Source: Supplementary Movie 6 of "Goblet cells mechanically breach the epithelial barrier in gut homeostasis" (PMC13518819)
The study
The authors ask how mucus-producing goblet cells fit mechanically among the absorptive enterocytes of the mouse small intestine, using tissue imaging, organoids, drugs, mouse genetics, force measurements and modelling.

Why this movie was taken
It is one of three laser-ablation movies, each cutting a different class of junction: goblet–enterocyte, enterocyte–enterocyte next to a goblet cell (E–E1), or enterocyte–enterocyte further away (E–E2). This one is the E–E2 cut. It shows a live intestinal tissue slice from a mouse with GFP-tagged endogenous non-muscle myosin IIA (grey), which marks the actomyosin at adherens junctions. A single junction is cut with an 800 nm pulsed laser 5 s after the start. Single panel, one image per second for about 1 min; the printed clock runs from 00:00 to 00:59. The caption gives the scale bar as 10 µm, but the pixel size in the methods would suggest about 5 µm, so the scale is unsure. Cell types are not labelled in the frames.

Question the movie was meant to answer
How do the ends of the cut junction and the surrounding cells behave after ablation, and what does this say about tension along this class of junction?

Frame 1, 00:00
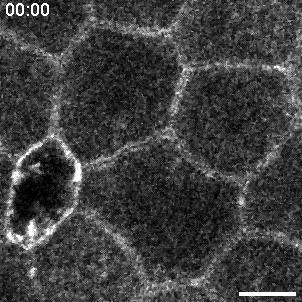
The apical surface of the gut epithelium is a sheet of cells bound edge to edge by adherens junctions, each lined by belts of actin and non-muscle myosin IIA. Motors in the belts pull along the junctions, and at vertices where three or more cells meet these pulls balance, so the sheet can bear load while staying sealed.

The small cell with the intense myosin IIA rim and dark interior is probably the goblet cell, its mucus-filled apex perhaps excluding the label. The larger, polygonal neighbours, with fainter rims, are probably enterocytes. The junction running outward from the goblet cell resolves in part into two parallel strands, suggesting that each enterocyte contributes its own belt. The enterocyte in the close-up does not touch the goblet cell, so its edges are of the E–E2 class, though nothing yet shows which will be cut.

The tissue is still intact: the myosin outlines have no obvious break, and most edges are fairly straight, consistent with junctions under some tension. Myosin level alone does not measure that tension. Cutting one junction will: if it was pulling, its end vertices should spring apart, with an initial speed reflecting tension relative to local drag. Little recoil would imply low tension or strong resistance.

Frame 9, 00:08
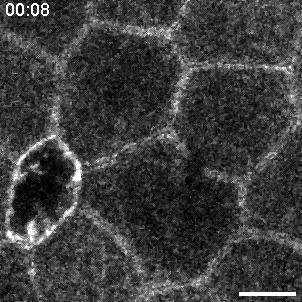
The laser has severed the belt shared by two enterocytes, one touching the goblet cell and one not, so this is the E–E2 cut. Myosin IIA disappears from the middle of that junction at 00:05, leaving a dark gap with a labelled stub on either side. Through 00:08 the two end vertices stay as far apart as before, within measurement noise.

If this junction had been pulling hard, its vertices should have sprung apart within the first seconds. Their near-immobility suggests that it carried low tension, or that drag and the surrounding cortex hold them in place. Bleaching of the GFP without a complete cut could look similar.

The enterocyte touching the goblet cell has already begun to lose diffuse myosin IIA: the signal falls first beside the gap and is down by a little under a tenth across the cell at 00:08. Something at the wound is probably draining or bleaching that pool. The stubs neither retract clearly nor gather extra myosin, so there is no sign of a contractile repair response yet. The neighbouring enterocytes and the goblet cell keep their outlines.

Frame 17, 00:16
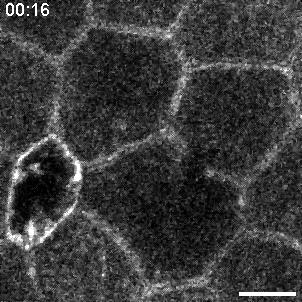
The two enterocytes that shared the cut junction are losing diffuse myosin IIA while their untargeted neighbours keep theirs. By 00:16 the one touching the goblet cell has lost about a fifth relative to the neighbours, and its partner, which started later, about a tenth. The loss began beside the gap and has reached the far side of each cell, so the wound probably acts as a sink: myosin may leak through a damaged membrane, or exchange with a damaged or bleached zone. No membrane or leakage marker tells these apart.

The cut junction has still not sprung open. Its end vertices are about 1% farther apart than before the cut, barely above the frame-to-frame wobble. In other epithelia the initial recoil speed reports the tension before the cut (PMC10366990), so the missing early recoil still suggests little net tension along this junction, or strong resistance around it.

Myosin IIA has neither refilled the gap nor built up on the stubs, so no repair ring is visible. The goblet cell keeps its shape and intense rim.

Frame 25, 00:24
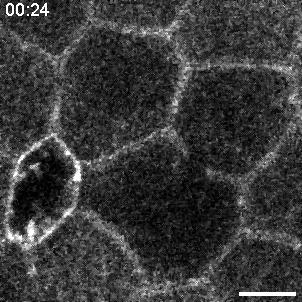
The wounded enterocytes now begin to spread. By 00:24 the apical outline of the one touching the goblet cell is nearly 2% larger than before the cut, and the end vertices of the severed E–E2 junction are about 1% farther apart; its partner has barely enlarged. These shifts are too small to see between single frames, but distances between untargeted vertices stay constant.

The opening lacks the fast start expected when a tense belt snaps. A slow expansion instead fits an apex that resists its neighbours' pull less than before, or a cell that swells through a damaged membrane. The same cell has lost over a quarter of its diffuse myosin IIA, and its partner about 15%, so weakened apical contractility is plausible, though not shown.

The vertex on the goblet-cell side keeps its kink toward the cut, so something still anchors it, perhaps the stub or the apical cortex. Myosin IIA has not refilled the gap or gathered on the stubs, so no contractile repair is visible. The goblet cell keeps its shape and internal myosin patches.

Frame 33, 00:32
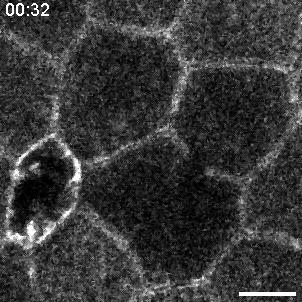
The wounded enterocytes keep spreading, so the sheet is no longer in its original force balance 27 s after the cut. By 00:32 the severed E–E2 junction's end vertices are about 2.5% farther apart than before ablation, and the apical outline of the enterocyte touching the goblet cell has grown by about 3%. Its edges move outward on several sides, including the edge shared with an uncut enterocyte, so this is not simply recoil along the cut axis. Lost apical contractility would do this, and so would swelling.

Diffuse myosin IIA in that enterocyte has levelled off nearly 30% down, which could mean that the leak has sealed or that the mobile pool is used up. Its partner is about a fifth down and still falling.

Myosin IIA remains missing from the gap, and the stubs and the belts around the two cells fade slightly rather than thicken, so no contractile repair shows. The goblet cell's rim shifts slightly where it faces the spreading enterocyte; its bright rim segments and internal patches stay in place, so its actomyosin looks persistent on this timescale.

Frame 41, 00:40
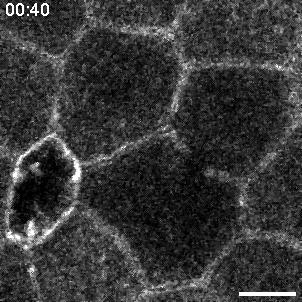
The wounded enterocytes go on expanding slowly 35 s after the cut. At 00:40 the outline of the one touching the goblet cell is nearly 4% larger than before ablation and its partner's nearly 2%, while the uncut enterocyte between them and the goblet cell has shrunk slightly. The severed E–E2 junction's end vertices are about 2.5% farther apart, with little further change since 00:32. The wounded apices therefore gain area at their neighbours' expense, as expected if they contract less or swell.

The partner's diffuse myosin IIA keeps falling and is a quarter down, while the first enterocyte stays on its plateau. Such a prolonged loss across a whole cell is hard to explain by one brief bleach of a small spot. It favours lasting damage at the wound, probably a membrane leak, though no marker shows one.

Myosin IIA does not refill the gap, but these cells now have less of it to supply, so the persistent gap alone does not prove a severed belt. The goblet cell keeps its overall shape and internal patches, its rim displaced only slightly where the expanding enterocyte presses.

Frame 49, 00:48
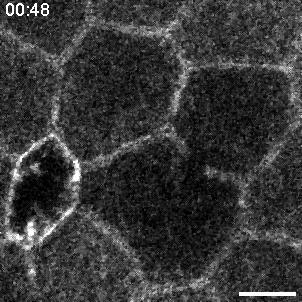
The severed junction keeps opening slowly 43 s after the cut, and no repair answers it. At 00:48 its end vertices are over 3% farther apart than before ablation, and the enterocyte touching the goblet cell has an apical outline about 4.5% larger. The opening has gone on at a roughly constant pace rather than slowing as an early elastic recoil would. This points to progressive relaxation or swelling of the two wounded apices more than to tension stored in the one junction.

The two myosin IIA stubs move with their vertices and do not clearly shorten, so the remaining belt ends pull weakly or are anchored along their length, probably by cadherin adhesions. They have lost roughly a fifth to a quarter of their signal, more than belts of uncut neighbours, so myosin is being lost from the belt ends rather than recruited. The partner enterocyte's diffuse myosin is now down as far as the first one's, about 30%.

The goblet cell keeps its shape apart from the slight shift of the rim facing the expanding enterocyte. Ranking junction classes requires the companion ablations.

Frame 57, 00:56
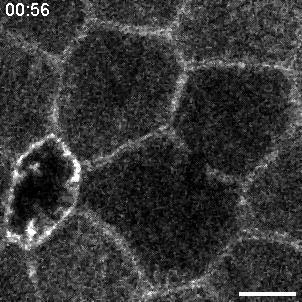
The wounded enterocytes are still spreading 51 s after the cut. At 00:56 the severed E–E2 junction's end vertices are about 4.5% farther apart than before ablation, the enterocyte touching the goblet cell is about 5% larger in outline, and its partner 2–3%. Nearby junctions between uncut cells hold their length, so the deformation belongs to the two cells the laser hit and the neighbours they displace.

Both cells have lost about 30% of their diffuse myosin IIA relative to untargeted neighbours. Expansion of a few per cent could not dilute the label that much unless the cells also grew taller, so myosin has probably left the apical plane or leaked out. If part of this pool was the contractile meshwork under the apex, its loss would let the apex relax.

The gap neither refills nor gains a contractile rim. The enterocyte junction meeting the goblet cell's tip brightens and fades in its middle, which is flicker. The goblet cell keeps its strong rim, with the side facing the wounded enterocyte shifted slightly away from it.

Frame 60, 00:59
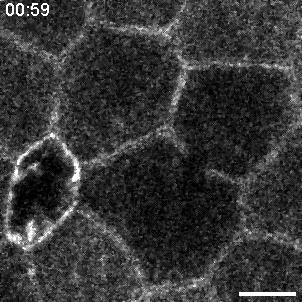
The sheet ends the movie slightly deformed. At 54 s after ablation the severed E–E2 junction's end vertices are nearly 5% farther apart than before the cut, and its two myosin IIA stubs still face each other across an open gap. The two wounded enterocytes remain enlarged and about 30% poorer in diffuse myosin IIA than their neighbours. Contractile closure has not started within this minute.

The slow, steady opening without an initial jump suggests that the junction itself stored little net tension, or that the cortex and neighbouring junctions resisted strongly. The expansion probably reflects weakened or swollen apices. It also favours real cell damage over simple bleaching of an intact belt.

The goblet cell keeps its angular outline and intense myosin IIA rim. Its rim looks thinner and smoother at 00:59, but it varies like this between seconds while the internal patches stay in place, so this is not remodelling. The contrast with the faint enterocyte belts makes it plausible that goblet–enterocyte junctions bear more tension, but myosin level alone cannot show it; comparing recoil across the three cuts would.

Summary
Neighbouring cells of the gut epithelium join through adherens junctions lined by actomyosin belts, whose pulls balance at shared vertices. At 00:00 the probable goblet cell carries a far stronger myosin IIA rim than the polygonal enterocytes around it. At 00:05 the laser removes myosin IIA from the middle of a junction between two enterocytes, only one of which touches the goblet cell, leaving two stubs. The end vertices do not spring apart: at 00:08 their separation is unchanged. They then drift apart slowly and steadily, by about 1% at 00:16, 2.5% at 00:32 and nearly 5% at 00:59, while distances between untargeted vertices stay constant. Both wounded enterocytes expand (about 5% and 2–3% in outline), and the uncut enterocyte beside them shrinks slightly. Over the same period both lose about 30% of their diffuse myosin IIA relative to neighbours, starting beside the gap; the cell touching the goblet cell loses it first. The gap neither refills nor gains a contractile rim, and the stubs fade. The goblet cell keeps its shape apart from a slight shift of the rim facing the wounded cell.

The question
The movie answers partly. The targeted E–E2 junction shows no fast recoil (00:00 against 00:08), then a slow opening of roughly constant speed (00:16, 00:32, 00:48, 00:59). Since initial recoil speed is what reports tension before the cut in other tissues (PMC10366990), net tension along this junction was probably low relative to the resistance around it. The late opening is poor evidence for junctional tension, because the wounded cells widen on several sides, as relaxing or swelling apices would. In frog epithelium the medial-apical actomyosin also shapes how junctions recoil (PMC6424563), so weak recoil need not mean a slack sheet. The spreading and prolonged myosin loss favour real damage over mere bleaching, without proving that the whole belt was severed. The single companion movies also show no large early jump, and their cut ends separate by about 1% (E–E1) and 3% (goblet–enterocyte), so this cut opened at least as far by the end. One junction per class cannot rank them; repeated cuts are needed.

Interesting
First, the two targeted enterocytes lose diffuse myosin IIA throughout, sharply limited by their own borders: one levels off around 00:24–00:32, the other is still falling near the end. The dimming is certain; a membrane leak is the likeliest cause, but sustained exchange with damaged or bleached cortex is possible. A membrane-impermeant dye or a second cytoplasmic marker would test this.

Second, the wounded cells expand as this myosin disappears. Reduced apical contractility or osmotic swelling could each do it. Cell-height measurements in z-stacks and cuts under myosin inhibition would separate them.

Third, the enterocyte junction ending at the goblet cell stays double-stranded from 00:00 to 00:59 when neighbouring seconds are averaged, although single frames often show one line. Each enterocyte probably keeps its own belt. The goblet cell's myosin patches inside its rim persist too; their identity is open, and mucin and actin staining would help. Mosaic GFP labelling would test the two-belt reading.

